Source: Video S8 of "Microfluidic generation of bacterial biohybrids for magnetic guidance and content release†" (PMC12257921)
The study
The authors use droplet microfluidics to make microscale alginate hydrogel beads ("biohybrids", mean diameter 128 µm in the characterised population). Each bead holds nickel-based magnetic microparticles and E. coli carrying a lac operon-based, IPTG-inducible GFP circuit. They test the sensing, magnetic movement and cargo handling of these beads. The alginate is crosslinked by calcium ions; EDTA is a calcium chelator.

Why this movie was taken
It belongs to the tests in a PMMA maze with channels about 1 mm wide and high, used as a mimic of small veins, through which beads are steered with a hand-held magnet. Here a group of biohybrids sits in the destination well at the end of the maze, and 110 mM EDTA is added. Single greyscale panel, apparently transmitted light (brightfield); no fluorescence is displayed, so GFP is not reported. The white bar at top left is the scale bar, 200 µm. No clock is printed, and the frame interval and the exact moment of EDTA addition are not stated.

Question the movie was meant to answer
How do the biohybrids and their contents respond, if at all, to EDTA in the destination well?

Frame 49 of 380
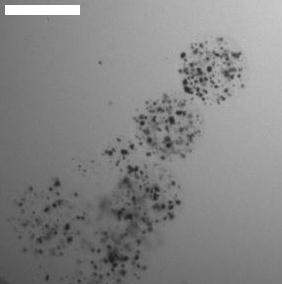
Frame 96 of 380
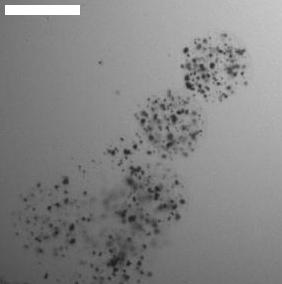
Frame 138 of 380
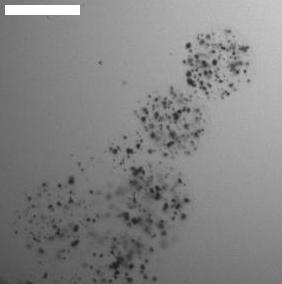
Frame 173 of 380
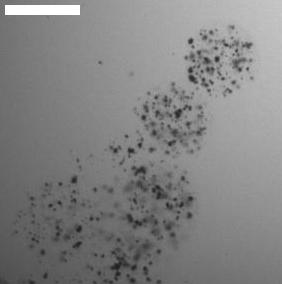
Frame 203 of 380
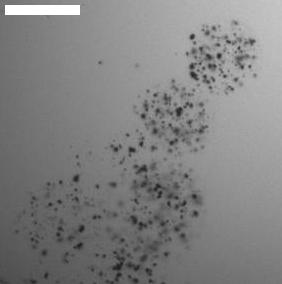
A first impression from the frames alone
The speck's drift speeds up roughly in step with the end bead's swelling, so part of the gel's apparent acceleration may not come from the gel. The notes give the speck about 34 µm in frames 49-96 (about 0.7 µm per frame), 25 µm in frames 230-258 (about 0.9) and 40 µm in frames 310-344 (about 1.2). The end bead's linear swelling rises over the same period from about 0.4% to about 1% per ten frames. Per micrometre of drift, swelling changes less: about 0.06% early, a peak near 0.12% in frames 230-258, then about 0.09%. A common change in real time per frame would quicken both, and the frame interval is not stated. Alternatively, stronger flow could renew EDTA at the bead surface, or the speck, which fades, may have risen into faster fluid while the gel softened independently. The reading that bridge loss speeds itself up therefore needs a time check.

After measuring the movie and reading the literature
Speck and bead width quicken, then part ways
A loose speck beside gel beads dissolving in EDTA drifts ever faster while the end bead widens faster too, but after about two thirds of the movie the bead's overall swelling slows as the speck keeps accelerating, so one change in frame timing cannot explain both.

No timestamps, tracer depths or still-EDTA control exist for this movie, so any cause is inferred. The finding rests on one speck and one end bead.

The speck's half is confirmed. Its drift rises from 0.60 to 1.23 µm per frame and the reader's distances are right. A stuck speck does not move, so this is not stage drift.

The bead's half depends on direction. Horizontally, the end bead's swelling rises from 0.38% to 0.89% and then 1.13% per ten frames. Divided by drift this gives 0.056, about 0.11 and 0.087% per micrometre, very near the reader's values. Vertically it falls from about 0.6% to 0.14%. Averaged over both axes, swelling rises from 0.48% to a peak near 0.9% around frame 250 and falls to about 0.6%, while the speck keeps accelerating. My own first particle tracks gave a deeper fall, but some tracks lay on the neighbouring bead, and a simpler registration gave a plateau instead. The masked registration used here recovers imposed unequal dilations, although real bead tilt remains untested.

Does a common clock explain the resemblance? It would quicken everything together. From frames 1-70 to 200-260 the speck quickens 1.39-fold; 3 of 6 bead swelling and translation rates rise similarly and 3 of 6 do not. From 200-260 to 310-370 it quickens a further 1.32-fold and 0 of 6 rise. Looking at width alone, 2 of 3 beads still rise. Beyond the shared trend, speck speed and end-bead widening show no link (0.87 raw, -0.11 detrended). A single change of interval is thus an unlikely main cause, but a partial early contribution is not excluded: scaled by the speck, the end bead's averaged acceleration to frame 260 shrinks to about 1.13-fold. The reader's request for a time check is therefore fair. Speck jitter, tried as a clock, is too weak to decide.

Flow renewing EDTA fits the early joint rise but not the late divergence unless crosslinks or free space run out. The simplest account is local, depth-dependent flow beside beads that swell on their own schedules; the speck's slight broadening fits, but depth was not measured.

The source paper reports only destruction "in seconds", with before and after images. Swelling that rises and then slows is known in other degrading microgels (PMC10606370).

Verdict: a real but limited resemblance, a sound caution for the first two thirds, and no support for a shared clock in the last third. Whether calcium-bridge loss speeds itself up is not tested.

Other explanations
(1) Real time per frame lengthens. For: no printed clock; the early x1.3-1.6 rise in 3 of 6 bead quantities matches the speck. Against: 3 of 6 stay flat early and 0 of 6 rise late, so every bead would have to slow in real time by a compensating amount. Background dims by 3.3 grey levels in the first half and 3.1 in the second, a weak clock of unknown cause. Speck jitter late/early is 0.78; simulated 5-95% is 0.46-2.0 for constant and 0.72-3.3 for stretched interval, so the test has little power. Main cause about 8%; a partial early contribution is not excluded.
(2) Flow renews EDTA and speeds swelling. For: joint rise to about frame 260. Against: detrended correlations with averaged swelling are -0.57, -0.33, -0.16, and all three beads slow late while the speck quickens. A lagged effect ended by crosslink exhaustion is possible. About 15%.
(3) Swelling beads push fluid and drive the speck. For: width rate and speed rise together to about frame 300. Against: it accelerates further as averaged swelling slows. About 8%.
(4) Measurement error. The speck is one continuous object in the sheets. My first tracks were contaminated; registration passes its controls, but bead tilt or out-of-plane motion could distort the two axes. About 4% for the speed-up or the late divergence being false.

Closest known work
PMC10606370 (opened, passages): disulfide microgels in glutathione. Same: crosslink loss gives a lag, swelling, then a slowing of swelling, with overlapping erosion. Differs: chemical reductant not calcium chelation, confocal imaging, no free tracer. Left as new: only that here one drifting speck and one bead's width trend upward together before diverging. PMC12257921 (source, opened): same experiment, reports destruction only. PMC5778843 (abstract only): crosslinker gradients and swelling. PMC4431396 (abstract only): tracer velocity against height in shallow channels. Six searches returned no EDTA-alginate study pairing swelling with flow tracers.

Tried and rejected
Particle-track strain (31 and, with forward/backward checks, 38): direction agrees but late values are biased by neighbour-bead particles and large residuals; not used for the verdict. Equal-axes registration gave a plateau of 0.70-0.76 late rather than a fall; it uses a fixed central window and cannot represent unequal axes. Allowing unequal axes, the fall appears in checks. Brownian clock: too weak. Background dimming clock: weak. Radius-of-gyration strain: failed its control. Second free speck: total speed 0.13-0.28 µm/frame with no clear trend, upward part decays, but sideways part rises 0.11 to 0.28 then 0.18, and it lies beside a moving bead, so it is not counted as decisive. One view call failed.

